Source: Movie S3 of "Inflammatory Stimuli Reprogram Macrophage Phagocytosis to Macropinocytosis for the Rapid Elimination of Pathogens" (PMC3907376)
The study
The authors activate mouse macrophages with inflammatory cytokines (interferon-γ, TNFα) or the phorbol ester PMA, and study how the cells take up bacteria and beads and what the macrophage protein coronin 1 does in this.

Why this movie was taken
It follows coronin 1 in living cells during PMA treatment. PMA is a chemical that directly activates protein kinase C. Companion movies show non-activated and interferon-γ-treated cells. The macrophages express coronin 1 fused to EGFP; green is taken to be this fusion protein, and the grey image appears to be transmitted light showing the cells. It is a single panel with several cells. The printed clock, read as h:min:s, runs from 00:00:30 to 03:00:30, and the number of distinct frames suggests about 30 s between images. The exact moment of PMA addition, the macrophage source for this movie, the microscope settings and the scale are not stated.

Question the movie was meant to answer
Where is coronin 1 in the cells, and does its distribution change over time with PMA?

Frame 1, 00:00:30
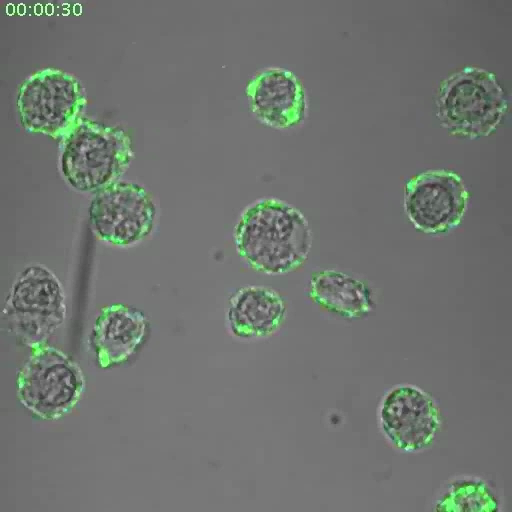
These are mouse macrophages, phagocytes that engulf particles and fluid by remodelling the actin cortex beneath their plasma membrane. Coronin 1, a leukocyte WD-repeat protein that assembles into trimers, associates with this cortex. In other work, it is recruited to phagosomes containing mycobacteria, where it helps the bacteria avoid delivery to lysosomes. PMA mimics diacylglycerol and activates protein kinase C directly, bypassing surface receptors. In cytokine-activated macrophages, PKC phosphorylation is reported to break coronin 1 trimers into monomers that are carried from the cortex to the cytoplasm (PMC7606305), and PMA also stimulates macropinocytosis in macrophages (PMC4310286). The movie therefore asks whether coronin 1 stays at the cortex or moves inward as PKC signalling continues.

For now, coronin 1-EGFP is mainly cortical: most cells carry a thin, punctate rim around a granular interior with little signal. The cells are mostly rounded, with few broad protrusions, so they are not widely spread. The rim is uneven, thickening into patches at some cell edges and where the two uppermost chained cells touch, probably where cortical actin is dense or two membranes overlap. Expression also varies; one cell at the left has almost no signal. Because the time of PMA addition is unknown, this is the earliest state recorded, not necessarily an untreated baseline.

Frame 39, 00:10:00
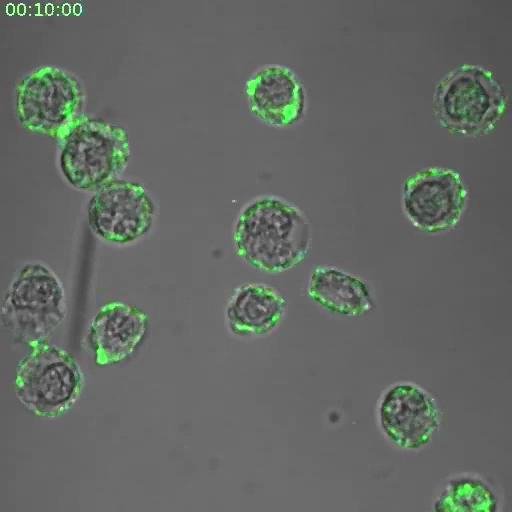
Coronin 1 stays at the macrophage cortex through these ten minutes, with no general release into the cytoplasm. Nearly every expressing cell keeps its punctate rim, and the granular interiors remain mostly weak in signal. The large patches also persist, including the two on opposite sides of the uppermost single cell and the one at the contact in the chain. They therefore probably mark lasting cortical thickenings or folds rather than brief ruffles. Smaller puncta vary in brightness and position around the rim, consistent with a cortex that keeps remodelling, although focus shifts could contribute. The same may explain the clearer central signal in the upper right cell.

The cells neither spread nor migrate appreciably. In other cells, PMA activates PKC within minutes, so either too little coronin 1 has been phosphorylated to detach it visibly, or its remaining actin and membrane contacts hold it at the cortex. Recent PMA addition is also possible.

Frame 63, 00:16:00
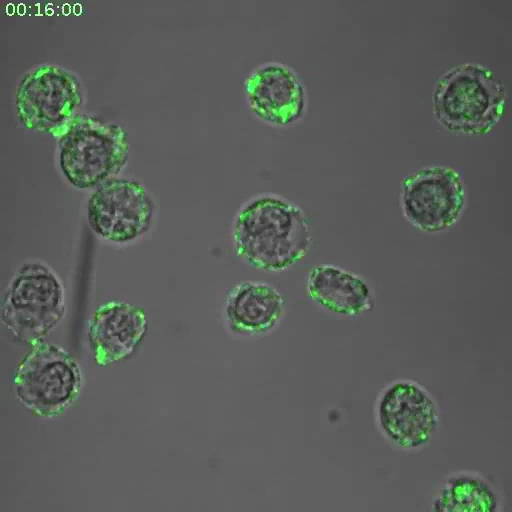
Coronin 1 remains mostly bound at the macrophage cortex, so PKC activation, if it is already under way, has not produced a general release of the protein. Expressing cells keep punctate rims around weaker interiors, and the large patches in the uppermost single cell and at the chain contact barely move, which supports stable cortical thickenings or folds. Small puncta along the rims keep changing from minute to minute, consistent with local actin turnover in a cortex whose overall layout is maintained.

The interiors are less dark than before in some cells. In the cell below the far upper right one, faint puncta appear over the middle from about 00:14:00 and its interior signal roughly doubles relative to its rim. The upper chained, uppermost single and lower right cells also brighten inside while their rims thin. The transmitted-light halos strengthen over the same minutes, so slow defocus that brings in cortex above or below the cell middle probably explains most of this, though an early inward movement in the first cell is possible. The cells still show no marked spreading or migration.

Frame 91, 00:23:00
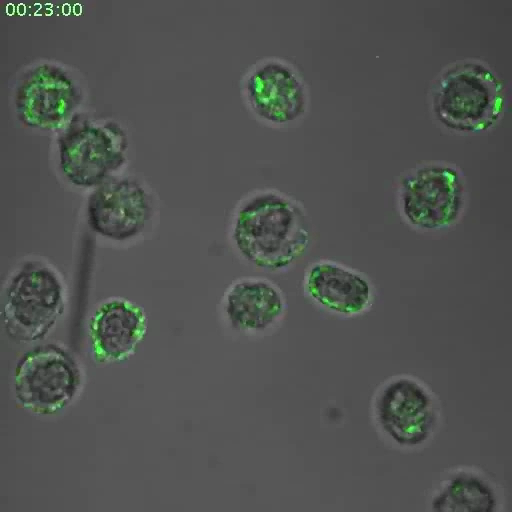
Coronin 1 holds its cortical pattern until about 00:22:30, with the rims, the chain-contact patch and both patches of the uppermost single cell still in place. The large central cell and the rounded cell at the lower left, whose nucleus is clearly outlined, stay dark inside. Interior signal does keep rising in several others, such as the uppermost and lower right cells, but their transmitted-light halos grow too, so slow loss of focus is the likelier cause. The cell below the far upper right one is harder to dismiss: its central puncta are clear by 00:18:00 and may be a first internal pool.

At 00:23:00 the pattern changes in most cells at once. Rims fade in the chained cells, the contact patch disappears, and puncta or short strands lie over several cell centres. This is probably not coronin 1 moving inward: the transmitted-light outlines change in the same step, pointing to a focus jump that now samples cortex at another height. The elongated cell and the tapered cell at the left keep clear rims, showing that cortical binding persists. The disturbance might accompany PMA addition, but that is a guess. The cells remain rounded, without clear spreading.

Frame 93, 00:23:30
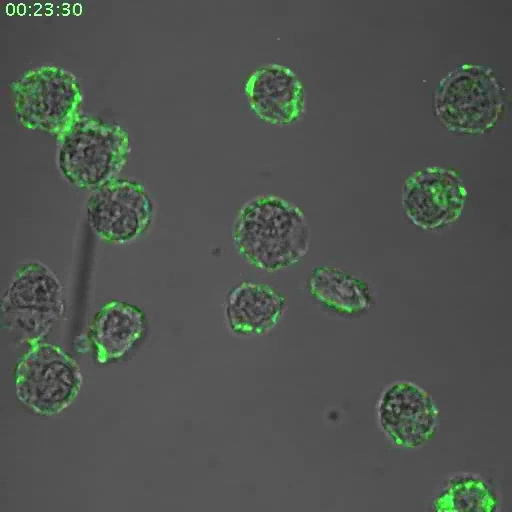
Coronin 1 was still bound to the cortex in most cells: within 30 s the rims reappear in the chained cells and most others, their interiors darken again, and both the chain-contact patch and the opposed patches of the uppermost single cell return where they were. Release and rebinding in so many cells at once, restoring the same local patches, is very unlikely. The transmitted-light outlines sharpen in the same step, so the central puncta at 00:23:00 were mostly cortex seen at another focal height.

One cell does not follow. The cell below the far upper right one keeps a bright central cluster in this sharper view, with interior signal now matching its rim, so it is probably the first to gather coronin 1 away from the edge; folded surface cortex remains possible. The far upper right cell loses its bright edge patches, probably because they lie at a different height. A small coronin-lined body, not visible before, now sits beside the tapered cell at the left, either a bleb-like protrusion or a shed fragment. The macrophages remain rounded.

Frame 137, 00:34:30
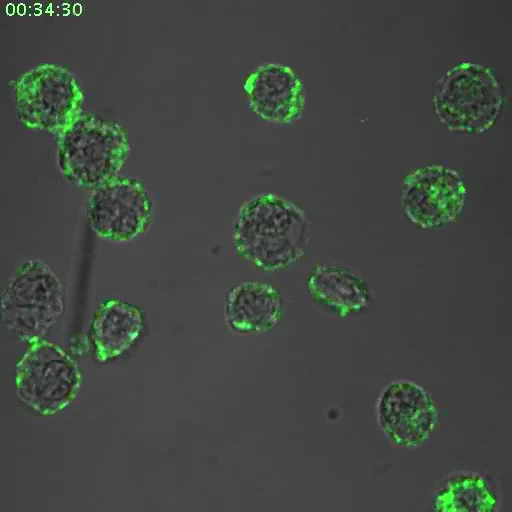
Coronin 1 remains mainly cortical in most macrophages, but the first signs of inward redistribution are building. The cell with the central cluster now holds more coronin 1 inside, relative to its rim, than 11 minutes earlier. The upper chained cell gathers a meshwork inside its rim, the lower right cell fills with puncta, and a faint signal begins to show in the large central cell. Rims persist in nearly all of them, and the lower chained and lower left rounded cells stay dark inside, so the response, if this is PKC-driven, starts at different times in different cells. All signal brightens together at about 00:24:30, probably an imaging change.

The cell edge is active too. The large central cell pushes out a small coronin-bearing projection at about 00:30:00 beyond a granule-poor, coronin-poor zone along one side, and withdraws it by about 00:32:00. The middle chained cell's broad coronin-rich crescent rearranges from minute to minute, probably a ruffling or folded cortex. The elongated cell ends with a small coronin-rich bump, and the body beside the tapered cell persists. No cell spreads or migrates appreciably.

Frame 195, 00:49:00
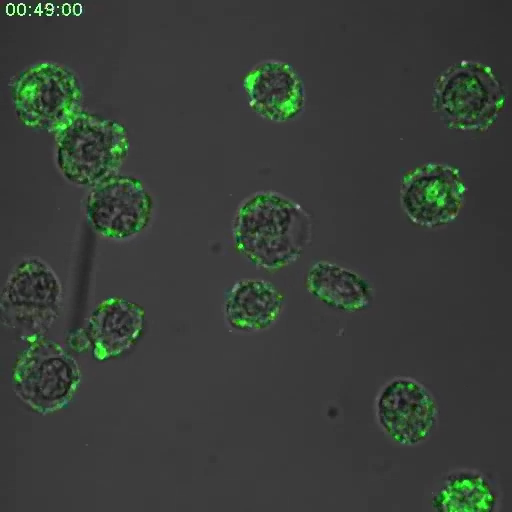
Coronin 1 is now moving or gathering inside several macrophages, while their cortical rims persist. The upper chained cell's meshwork condenses into a bright mass on one side, roughly doubling its interior signal relative to the rim. The large central cell, dark inside until half an hour, gains puncta through its granular part, and the small cell below it fills in as well. The cell with the central cluster compacts its puncta into a brighter, partly looped cluster that is clear by 00:44:30. Slight defocus may add to some of this, but the large central cell stayed dark through the earlier focus drift, so real partial redistribution is the better reading there. PKC-driven release would fit; coronin-coated macropinosomes are possible, but no ruffle is seen closing.

The middle chained cell's crescent bulges and retracts, leaving a bright patch. The elongated cell's bump lengthens until about 00:38:00 and is gone by 00:49:00, so it was a transient protrusion. The large central cell's clear zone, present from the start, stays free of coronin 1, perhaps a bleb, vacuole or thin lamella. The lower chained cell still shows a dark interior, so timing differs between cells. No cell spreads.

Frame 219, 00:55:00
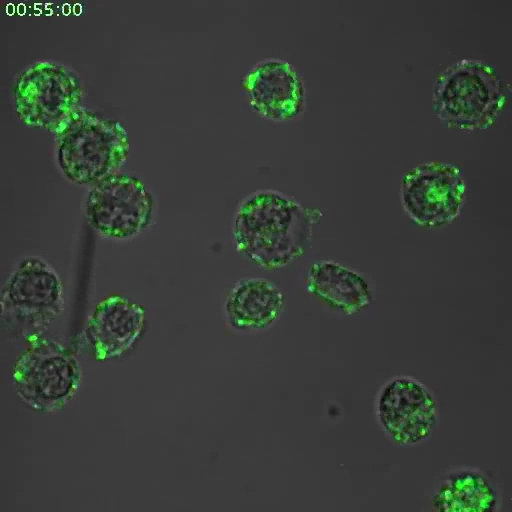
Coronin 1 keeps building up inside macrophages that began to fill earlier, and the rounded cell at the lower left now joins them. In that cell faint signal spreads through the cytoplasm on the side away from the nucleus, while the nucleus stays dark. Cortex seen face-on would not be expected to respect the nuclear outline, so this is probably coronin 1 in the cytoplasm. The upper chained cell's mass, the large central cell's granular-zone puncta and the central cluster all persist. Rims remain, so the loss from the cortex is only partial.

The large central cell again protrudes beyond its clear zone: a coronin-bearing dot appears at about 00:51:00 and becomes a small, irregular projection that shifts along the edge to the far end of the zone by 00:55:00. Repeated protrusion makes an active actin-rich margin more likely for the zone's outer edge, although a bleb with a filament attached is possible. The elongated cell becomes more angular and forms another small coronin-rich bump at one corner. In the uppermost single cell, the lower patch shows a small ring, a fold or a forming macropinosome; one frame cannot decide. No cell spreads.

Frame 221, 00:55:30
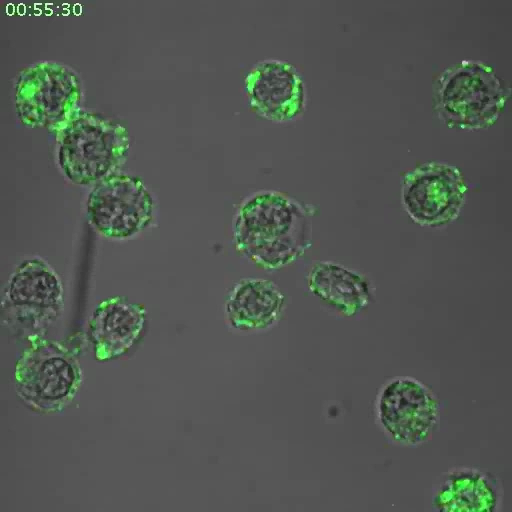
Coronin 1 inside the macrophages survives an abrupt change in viewing conditions, which argues that much of it is really there. The transmitted-light background brightens across the whole field and outlines sharpen in the same 30 s, so illumination and focus have both probably changed. The uppermost single cell darkens inside, as expected if defocus had added some of its interior signal. Yet the upper chained cell's mass, the central cluster, the signal in the large central cell's granular part and the cytoplasmic signal beside the nucleus of the lower left cell are all still present in the sharper view. This step is therefore not a release event, but it supports the gradual inward redistribution that preceded it.

The cortical structures also survive: the chain-contact patch, both patches of the uppermost single cell and most rims, including the lower chained cell's. The large central cell's projection is fainter, either retracting or out of focus, and its clear zone remains coronin-poor. The small ring in the uppermost cell's lower patch looks filled in, which the focus step alone could produce. The disturbance might mark PMA addition or refocusing, but that is a guess. No cell has spread.

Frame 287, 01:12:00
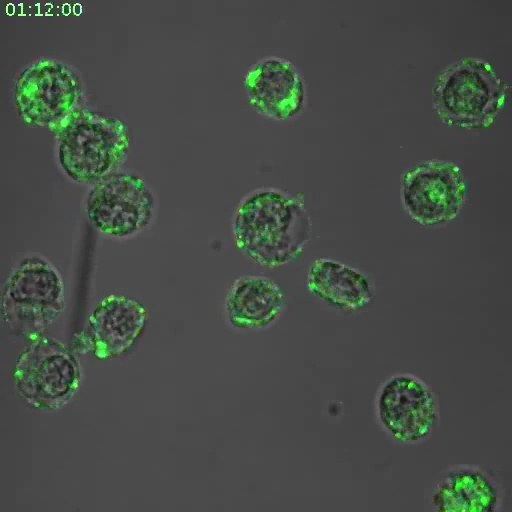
Coronin 1 is redistributing inward in most of the macrophages, with the lower chained cell the clearest new case. Its rim is strong at 00:58:30; by about 01:03:30 the rim breaks into patches while signal spreads over the half of the cell facing its neighbour, and by 01:12:00 its interior signal relative to the rim has roughly tripled. The rounded cell at the lower left fills further beside its dark nucleus, the large central cell gains more signal in its granular part, and the middle chained cell fills in while its crescent flattens. The rise is gradual and staggered between cells, unlike the field-wide steps of refocusing, so partial detachment from the cortex is the likeliest reading; PKC-driven release would fit. Some surface cortex may still contribute, since the signal is punctate, and all of these cells keep at least part of their rims.

The large central cell's projection comes and goes and ends smaller, near the upper end of the clear zone, which stays coronin-poor. The central cluster in the cell at the right shrinks to a smaller focus. The small ring in the uppermost single cell's lower patch reopens, so it had not been lost. The chain-contact patch and the uppermost cell's patches persist, and no cell spreads.

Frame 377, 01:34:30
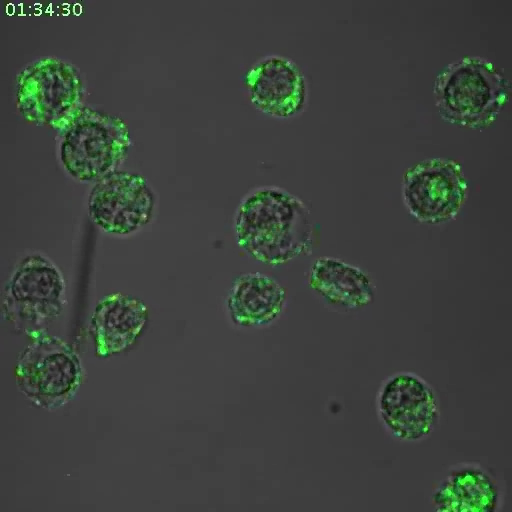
Coronin 1 continues its partial shift into the cell body, now more slowly. The lower chained cell fills further over these 22 minutes and keeps only a broken rim, so this is a lasting, progressing state rather than flicker. The rounded cell at the lower left keeps signal in its cytoplasm against a dark nucleus while its rim weakens, and the elongated cell fills along one side. The large central cell has levelled off. Rims survive in nearly all cells, so cortical and internal coronin 1 now coexist.

The tapered cell at the left joins the response. The coronin-lined body beside it, present since 00:23:30, fragments and fades from about 01:26:00, so the cell has probably retracted a protrusion or lost a fragment. From about then, signal starts to spread from its coronin-rich tip, present from the start, into the cytoplasm beneath the nucleus.

In the uppermost single cell the lower patch loosens into a thinner band while the opposite one holds, so these thickenings are long-lived but not fixed. The central cluster in the cell at the right opens into a small ring at about 01:22:00 and compacts again, so its earlier shrinkage was not the loss of a vesicle. No cell spreads.

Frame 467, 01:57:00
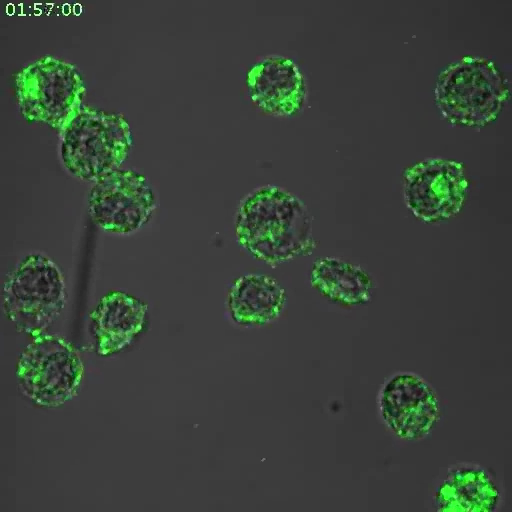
Coronin 1 is now split between rim and cell body in most macrophages, and the tapered cell at the left shows the clearest further change. Its cytoplasm beneath the nucleus fills steadily with coronin 1, about doubling by 01:53:30, while the nucleus stays dark and the tip becomes blunter. In the lower chained cell the signal is a meshwork of puncta on the side facing its neighbour, with a broken rim; it is structured rather than an even haze, as expected if coronin 1 is on membranes, on actin or in small assemblies inside the cell.

At 01:55:30 all signal rises by about half in one 30 s step, even in the poorly expressing cell at the left. Rim and interior rise together, so this is an imaging change and not recruitment or release. The brighter view shows coronin 1 in the lower left rounded cell as a cluster in the cytoplasm outside its dark nucleus. The far upper right cell loses some central signal, suggesting that part of this was surface cortex, whereas the compact cluster in the cell below persists.

The large central cell's projection recurs many times beyond the clear zone; at 01:57:00 puncta mark the zone's lower edge. No cell spreads.

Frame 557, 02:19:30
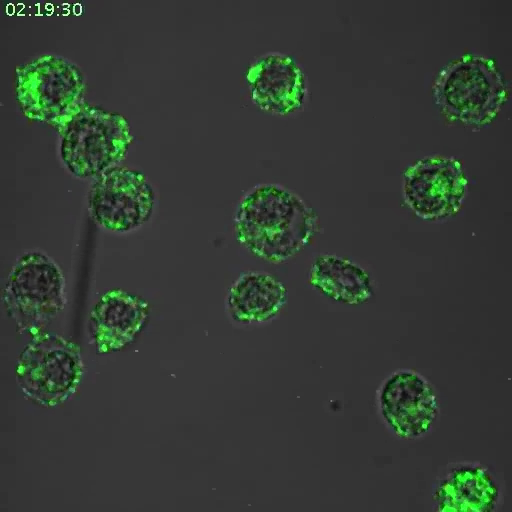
Coronin 1 has reached a mixed distribution that holds for these 22 minutes: the balance between interior and rim barely changes in most macrophages. The lower chained cell keeps a meshwork of puncta inside a thin, broken rim, the tapered cell keeps its filled cytoplasm beneath a dark nucleus, and the lower left rounded cell keeps its cluster outside the nucleus. The partial redistribution has therefore levelled off well short of emptying the cortex, as a balance between coronin 1 binding and release would allow. Its signal stays punctate, so it does not look like a freely diffusing pool.

The remaining cortex stays dynamic. The middle chained cell's crescent repeatedly spreads and gathers, ending as a compact patch on a lobed edge, probably through continued actin turnover, and the chain-contact patch becomes looser, so even this long-lived site is not fixed. In the large central cell, small projections come and go and coronin puncta line more of the clear zone's outer edge by 02:19:30. A cortex therefore probably bounds the zone, but a lamella, a long-lived bleb or a vacuole beneath the cortex would all fit. The cluster in the cell at the right loosens late. No cell spreads.

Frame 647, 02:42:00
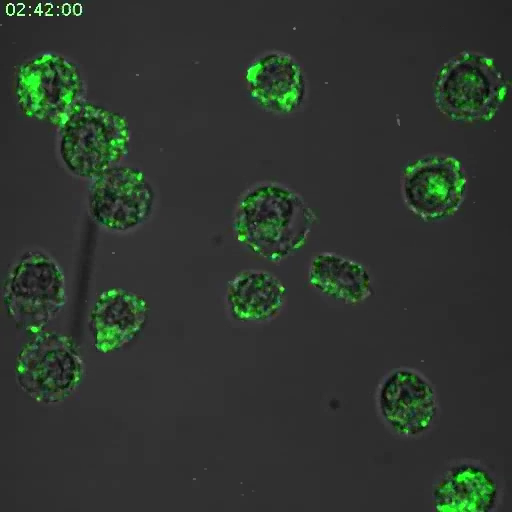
Coronin 1 keeps its mixed distribution late in the recording: discontinuous rims plus clusters and meshworks within the cell body. The lower chained cell carries puncta across the side facing its neighbour plus one bright edge spot, the tapered cell's cytoplasm stays filled around a dark nucleus, and the upper chained cell keeps its bright mass. Interior signal rises slightly relative to the rims in some cells, but the transmitted-light halos strengthen as well, so defocus probably adds to that change. No even cytoplasmic haze develops.

The middle cell's crescent loosens and regathers, forms a broad band by 02:38:30, then breaks into separate puncta by 02:42:00, as expected if actin keeps turning over there. The large central cell's projection briefly becomes a small coronin-lined ring beyond the clear zone at 02:24:30 and collapses within 30 s, then shifts along the outer edge and back. This favours an active membrane margin over an inert vacuole wall; the ring could be a small bleb or a ruffle curling over, but it is not seen to enter the cell. The cluster in the cell at the right changes shape but persists, which favours an internal pool. No cell spreads.

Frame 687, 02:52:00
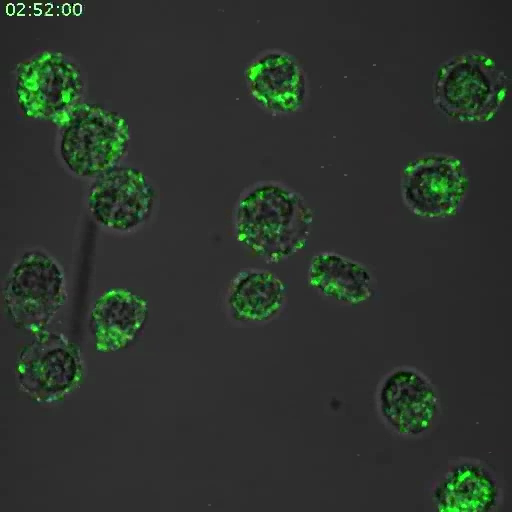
Coronin 1 stays distributed between cortex and cell body ten minutes later. Interior signal still edges up relative to the rims in the chained, uppermost and lower right cells, but their outlines and halos degrade as well, so slow loss of focus is the likelier cause of this last rise. The tapered cell and the lower left rounded cell, whose nuclei remain dark, show no further net gain, which fits a redistribution that levelled off earlier. The lower chained cell keeps its meshwork without an even haze.

Dense cortical patches are loosening rather than emptying: in the uppermost single cell the lower patch holds until about 02:50:30, then opens into small loops by 02:52:00. Rearranging cortical folds would produce this. Coronin-coated macropinosomes are possible, but no loop is followed through closure and inward movement.

The large central cell's projection shrinks after 02:43:30, and puncta then come and go along the clear zone's outer edge, again favouring an active margin. By 02:52:00 the zone looks narrower and partly overlain by puncta, though one frame cannot exclude a focus effect. The cluster in the cell at the right loosens and regathers, and the chain-contact patch persists. No cell spreads.

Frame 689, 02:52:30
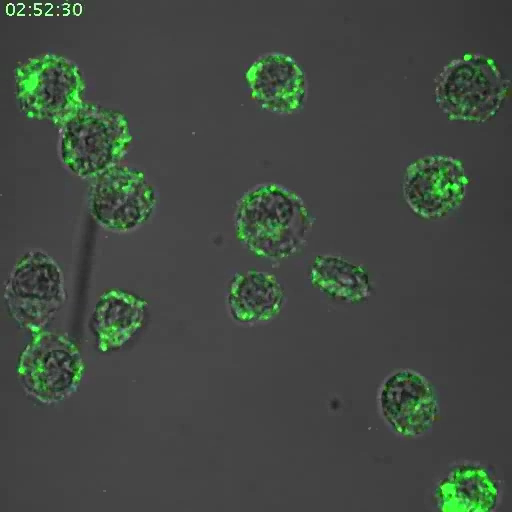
Coronin 1 is still divided between cortex and cell body when the view sharpens nearly three hours in, and this step separates the two. Transmitted light brightens across the field and outlines change in the same 30 s, so illumination and focal height have probably changed. The upper and middle chained cells, the small central cell and the uppermost single cell darken inside while their edge signal strengthens, so part of their late interior signal was defocused cortex rather than released protein. Even so, the upper and middle chained cells remain fuller inside than at the start.

Other cells do not revert. The tapered cell, the elongated cell, the lower left rounded cell and the cell with the central cluster keep their interior signal in the sharper view; in the tapered and lower left cells it lies beside a clearly outlined, coronin-poor nucleus, as expected for cytoplasmic coronin 1. The lower chained cell regains a thin, nearly continuous punctate rim, so its broken rim was partly a matter of viewing height, but its meshwork remains.

The far upper right cell again loses central signal, as expected if that was surface cortex. The large central cell's clear zone is broad and coronin-poor, so its apparent narrowing was not lasting. No cell spreads.

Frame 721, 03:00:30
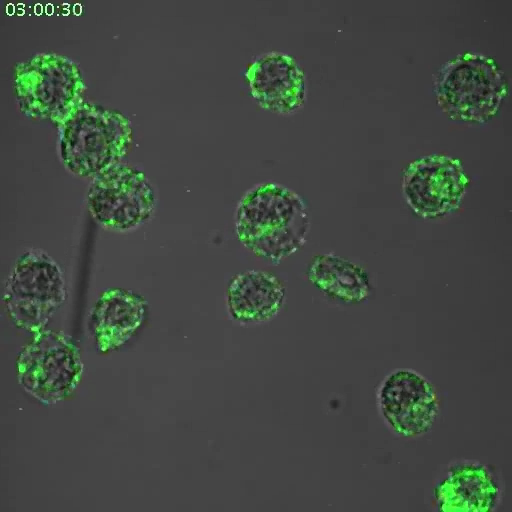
Coronin 1 ends the three-hour recording partly redistributed: punctate rims persist, but most macrophages now also hold clustered or meshwork coronin 1 in the cell body that was not there at the start. In the large central cell and the lower left rounded cell, which began almost empty inside, interior signal now stands at more than half the rim level, and it avoids the nucleus of the lower left cell and the clear zone of the large one. That fits partial release from the cortex into the cytoplasm, as PKC activation might cause, but the signal is not an even haze and the cortex is not emptied. The uppermost single cell remains mainly cortical, so cells differ. No cell has spread markedly.

Local rearrangement continues to the end. The middle chained cell's crescent gathers at its edge, then thins into puncta outlining a lobe, and its lower neighbour keeps a coronin-rich meshwork on the side facing the contact. The large central cell's projection reappears at 02:53:30 and fades within minutes, fitting transient protrusion. Its internal signal draws into a streak across the cell, beside the dark granular part, making an internal accumulation likelier than a fold. In the cell at the right, the cluster separates from the edge spot, also favouring an internal pool.

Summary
Coronin 1 associates with cortical actin beneath the macrophage membrane. PMA activates PKC, and in other work PKC phosphorylation in cytokine-activated macrophages breaks coronin 1 trimers into monomers that move from cortex to cytoplasm (PMC7606305). At 00:00:30 most expressing cells show a punctate coronin rim around darker interiors. Coronin 1 then gathers inside the cells gradually and at different times: first in the cell at the right (faint from about 00:14:00, clear at 00:23:30), then in the upper chained and large central cells (about 00:35:00–00:55:00), the lower left rounded cell (from about 00:50:00), the lower chained cell (from about 01:00:00) and the tapered cell at the left (from about 01:25:00). It levels off by about 02:00:00. Rims become patchier but survive, and cells neither spread nor migrate markedly.

Focus drifts and is reset near 00:23:00, 00:55:30 and 02:52:30, and all signal brightens at 01:55:30. Comparing only the sharp views just after resets and the start, the median interior-to-rim ratio still rises from about 0.1 to 0.2, 0.3 and 0.6.

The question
Largely answered. Coronin 1 starts mainly at the cortex and over three hours shifts, in most cells, to a mixture of discontinuous rim and clustered or meshwork signal in the cytoplasm. It avoids clearly outlined nuclei and the large central cell's clear zone, which argues against simple overlying cortex. It is a partial redistribution, without complete loss from the cortex or an even haze, and the uppermost single cell remains mainly cortical. In the companion movie of non-activated cells, rims stay sharp and interiors stay dark for more than five hours; in the interferon-γ movie, coronin 1 moves inward over hours in most cells, with a similar pattern. This supports activation as the cause, but the PMA addition time is unknown and one plane cannot fully separate internal protein from surface folds.

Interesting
1. Coronin 1 gathers beside the nucleus or nucleus-like area in the cell at the right, the upper chained cell, the lower left cell and the tapered cell. It could be released protein in small assemblies, or coat macropinosomes or endosomes. Fairly sure it is internal, unsure what it sits on. Test with z-stacks, a membrane dye, fluid-phase dextran and Rab markers.

2. The large central cell has a granule-poor, coronin-poor zone throughout, with repeated transient projections at its edge from about 00:30:00, once a coronin-lined ring (02:24:30). It could be a lamella, bleb or vacuole. Sure it persists, unsure of its identity. Test with membrane and F-actin markers and volume imaging.

3. The response is staggered by more than an hour between cells, and coronin-rich patches persist for hours in the uppermost single cell and at the chain contact. Cells may differ in PKC activity, or some cortex may resist release. Sure of the stagger, unsure of the mechanism. Test with a PKC activity reporter, PKC inhibition, phosphorylation-site mutants and photobleaching recovery.

